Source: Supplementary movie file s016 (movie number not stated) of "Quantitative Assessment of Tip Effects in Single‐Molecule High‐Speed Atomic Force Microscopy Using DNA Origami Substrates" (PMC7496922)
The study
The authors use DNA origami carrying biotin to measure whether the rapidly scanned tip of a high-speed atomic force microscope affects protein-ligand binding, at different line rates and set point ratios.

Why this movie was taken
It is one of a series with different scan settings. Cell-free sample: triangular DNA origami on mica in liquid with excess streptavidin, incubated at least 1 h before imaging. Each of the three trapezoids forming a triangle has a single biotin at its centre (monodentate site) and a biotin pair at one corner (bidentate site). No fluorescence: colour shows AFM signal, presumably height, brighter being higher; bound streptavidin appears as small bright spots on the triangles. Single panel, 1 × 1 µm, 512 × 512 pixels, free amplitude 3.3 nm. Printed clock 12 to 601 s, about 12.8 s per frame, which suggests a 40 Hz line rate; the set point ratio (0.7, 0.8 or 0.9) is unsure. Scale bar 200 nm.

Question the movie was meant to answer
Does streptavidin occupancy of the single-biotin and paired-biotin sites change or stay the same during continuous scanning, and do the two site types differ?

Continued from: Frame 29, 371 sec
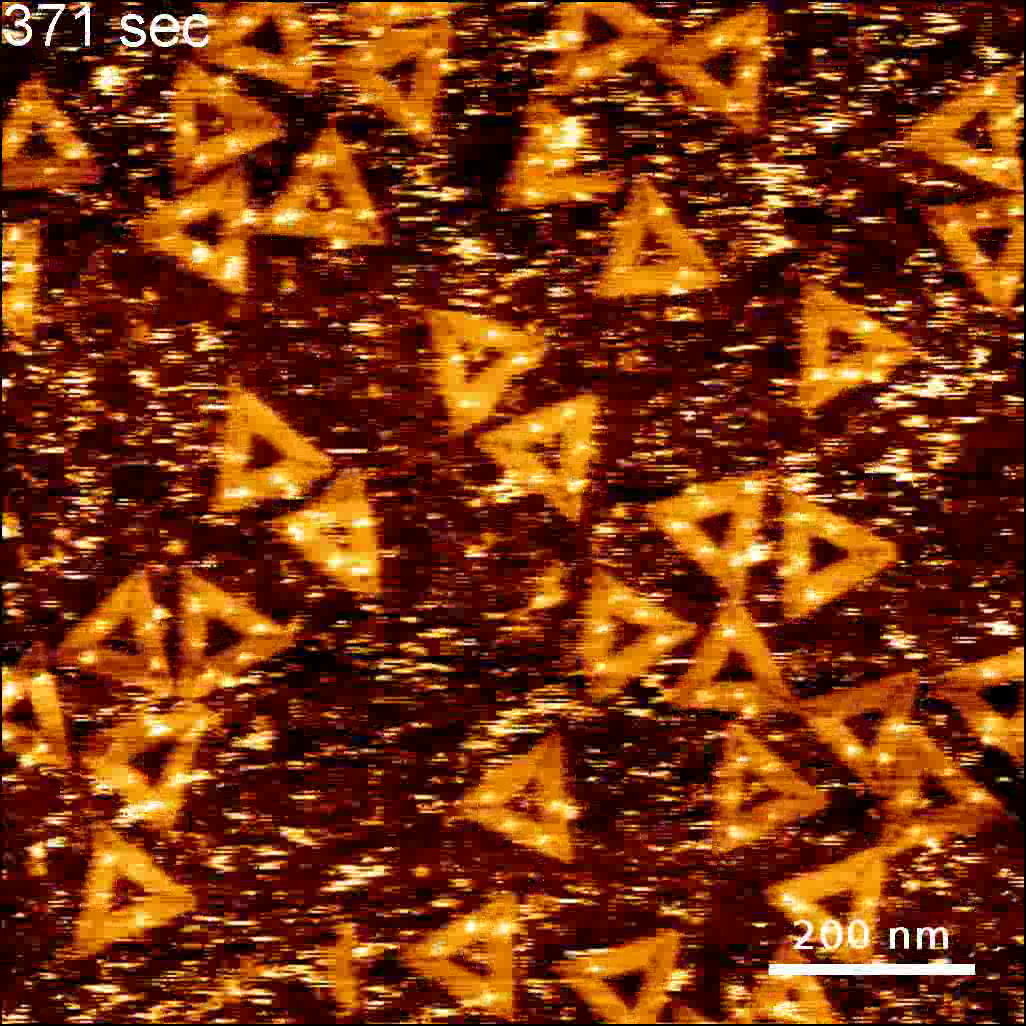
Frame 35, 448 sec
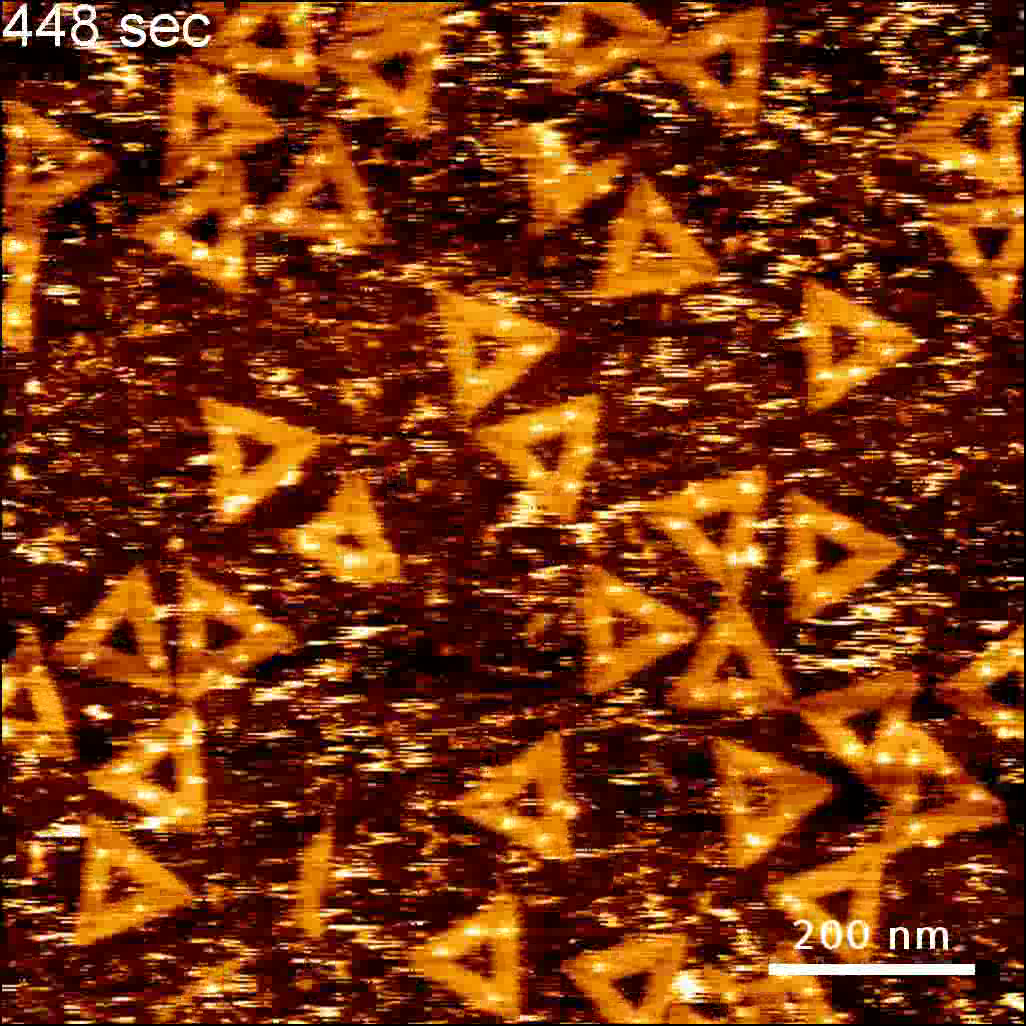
Streptavidin now shows both loss and gain at single sites. On the upper mid-field triangle, the spot at the centre of the upright arm, a single-biotin position, fades at about 422–435 s and stays away. On the left-of-centre triangle, the long-empty corner site near the upper end of the upright arm carries a clear spot again from 435 s, so free streptavidin can refill a biotin pair. The isolated left-pointing triangle below mid-field still lacks its upper-arm centre spot for most of these passes, apart from a faint return between about 396 and 448 s, and the corner spot on its upright arm stays absent. The right-pointing triangle of the corner-to-corner cluster keeps its spots.

The triangle beneath the lower-left pair shows compact spots from 396 s where streaks had blurred its arms, supporting masking by loose streptavidin rather than new specific binding. It barely turns until 422 s, then tips by about 10° at 448 s. Streaks now hide the lower corner of the mid-field pair.

Between 435 and 448 s the left-of-centre triangle and the one below it both rotate and draw apart, while the misshapen origami changes from wedge to compact corner-down form, probably by turning or refolding. The bar-like fragment slides roughly 90 nm after 422 s. The patch near mid-field fades from view by 448 s, suggesting weakly held material.

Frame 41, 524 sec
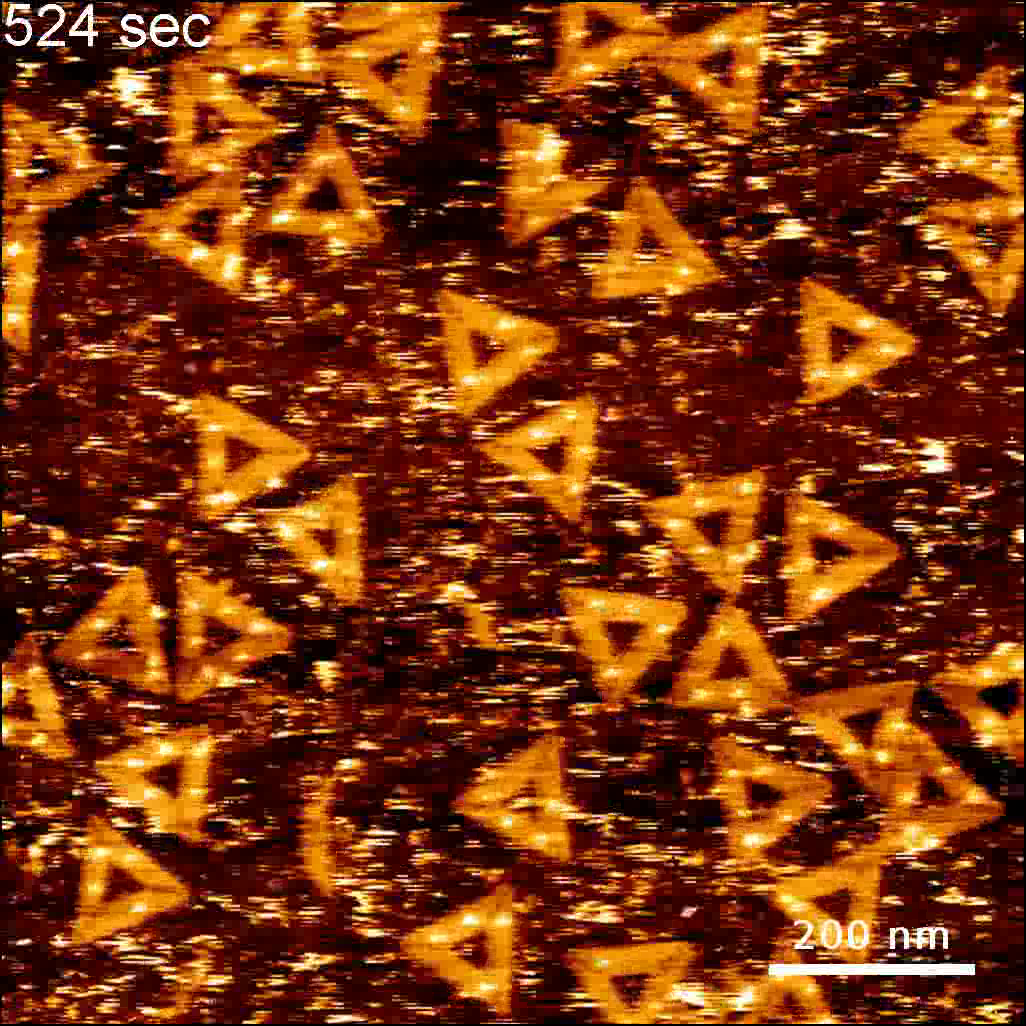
Streptavidin mostly stays with platforms that turn, but not everywhere. The right-pointing triangle of the corner-to-corner cluster rotates by about 20° at 486 s, largely swings back at 499 s, then lies corner-down by 512 s and stays there. Most spots remain on its arms, yet the one at the centre of its upright arm, a single-biotin position, fades as it turns, at 486–499 s, and is still absent at 524 s. Release and reorientation may share a cause, such as a harder tip contact, but one coincidence cannot show that. On the triangle beneath the misshapen origami, the spot near the upper end of the right arm also goes at 486 s. The triangle below the left-of-centre one turns left by 460 s and then holds, as if it settled into a better set of ion-bridged contacts.

The streaks that hid the lower corner of the mid-field pair have gone and the corner is intact beneath, supporting masking by loose streptavidin. On the isolated upper-right triangle the upright arm looks barer at 524 s, but one pass cannot establish release.

The bar-like fragment tips nearly flat by 486 s, is upright again at 499 s and looks bowed at 524 s, probably from flexible DNA or motion during the scan. A hooked piece beside the cluster at 473 s and an oblique one nearby from about 499 s may be the same loose DNA re-adsorbing.

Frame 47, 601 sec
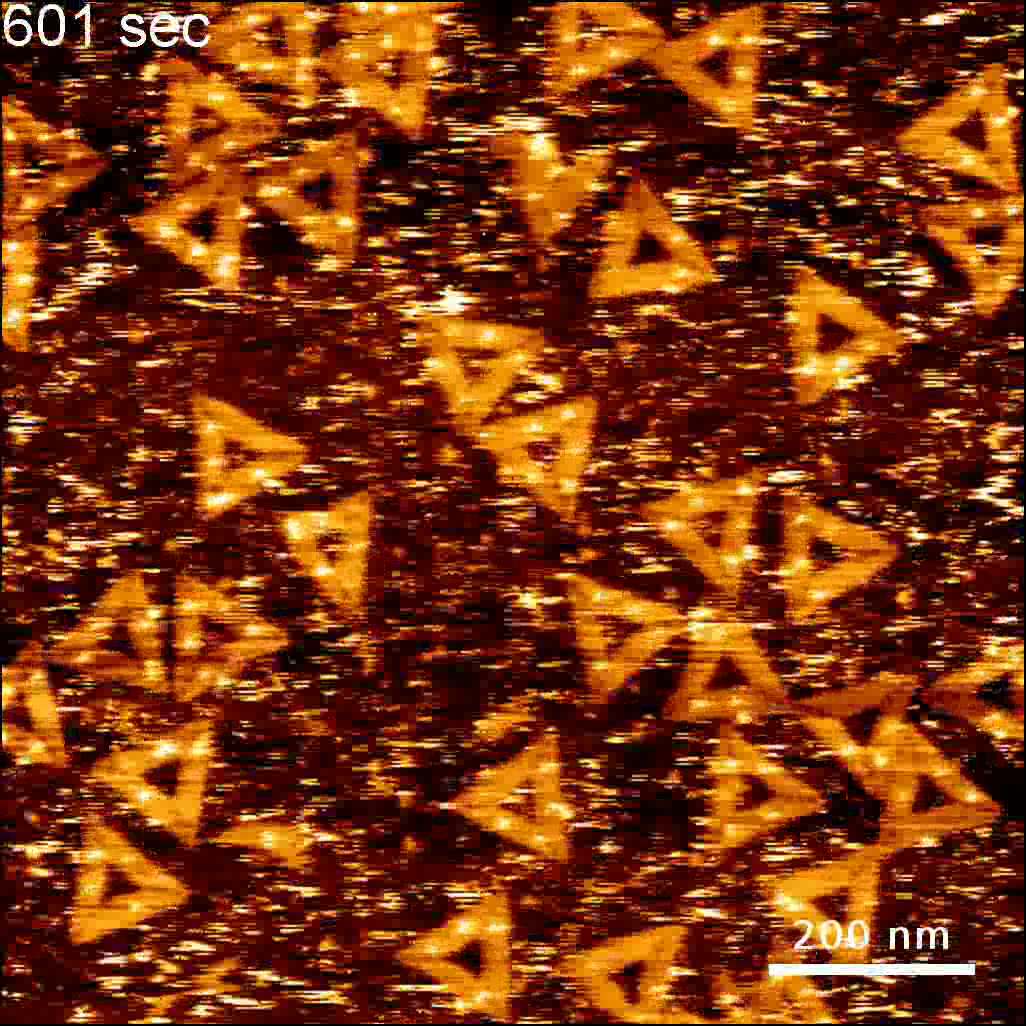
Streptavidin ends the movie still bound at most sites, while a few more sites change. On the isolated left-pointing triangle below mid-field, the corner spot missing since 345 s is back at 589 s and 601 s, so a biotin pair has probably been refilled, whereas the single-biotin site at the centre of its upper arm stays empty. On the triangle beneath the misshapen origami, the central spot of the right arm returns by about 550 s. New losses appear too: a central spot on the uppermost cluster triangle and a corner spot on an upper-left triangle are gone from about 537 s, and the isolated upper-right triangle loses the central spot of one arm at 550 s, though its other clear spots remain. Exchange is thus slow and local rather than a general stripping.

The upper-left triangle that turned in the first minute swings back by nearly 30° at 589 s, in one frame interval, and holds. The upper mid-field triangle turns corner-down by 576 s, meets its neighbour and stays there. The tilted cluster triangle points right again by 550 s, wavers, and ends partly tipped. The bar-like fragment, upright until 550 s, lies nearly flat and displaced by 563 s, tilts at 588 s, then shows only a short wedge. Weak DNA-mica contacts remain the most visibly labile link, whether disturbed by tip or thermal motion.

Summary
Biotin on each DNA origami triangle captures streptavidin, while weaker contacts hold the DNA on mica. Most sites filled at 12 s are still filled at 601 s, as expected for biotin-streptavidin bonds that usually last days, but a minority empty in single steps and stay empty for many passes, and a few refill. The DNA-mica contacts yielded more visibly. The isolated upper-right triangle turned and returned by 140 s; the left triangle of the lower-left pair turned about 25° by 268–281 s and was back by 320 s; an upper-left triangle that turned in the first minute swung back by nearly 30° at 589 s. The bar-like fragment repeatedly tipped and moved, and the misshapen origami changed form. Streaks on the mica, probably loose streptavidin, rearranged throughout and sometimes masked sites, as at the lower corner of the mid-field pair at 448 s. Tip forces and thermal motion could both drive the movement.

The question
Occupancy falls modestly rather than staying constant. Following 19 triangles through their rotations gives 57 centre (single-biotin) and 57 corner (paired) positions, assigned by place on the arm. A clear spot is present at about 86% of centre sites in the first 100 s and 69% in the last 100 s, against 83% and 77% of corner sites. Matching corner positions without biotin read as filled only about 9–15% of the time, with no trend, and spots that persist keep their brightness, so a blunter tip does not explain the drop. Resampling the triangles puts the centre loss at 7–27 percentage points and the corner change between a 17-point loss and a 2-point gain. The single sites therefore probably lose more, but the difference is not secure. Examples are a single site on the isolated left-pointing triangle that empties at 256 s and ends empty, and its paired site that empties at 345 s and refills by 589 s. In a later study on rectangular origami scanned much faster, single-biotin sites lost about 40% of occupancy and paired sites 10% or less (PMC11475364), the same direction. This movie alone cannot say that the tip causes the loss; other scan settings and an unscanned area are needed.

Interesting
1. About 13 to 17 of 19 triangles, depending on the frame, lie within 15° of having one edge perpendicular to the scan lines, where random orientation would give about half. Scanning, the mica lattice or neighbour contacts may favour this. Confidence that the bias exists is fairly high, but its cause is a guess. Rotating the scan direction relative to the mica and changing its ion content would separate the causes.

2. The triangle beneath the misshapen origami exchanges protein repeatedly: the centre site of its right arm empties near 345–358 s and refills near 540–550 s, while a corner site on that arm fades near 294 s, returns at 358 s and is lost from 486 s. Contact with its loose neighbour might disturb it, but this is a guess of low confidence. Comparing touching with isolated triangles would test it.

3. Loose material, probably streptavidin, moves across mica and sometimes gathers on triangles. It could be a local reservoir for refilling; clear refilling is seen on the left-of-centre triangle at 435 s and the isolated left-pointing one at 589 s, but whether the protein came from the mica or from solution is unknown. Washing out excess streptavidin, or adding biotin to block its open pockets, would test it.

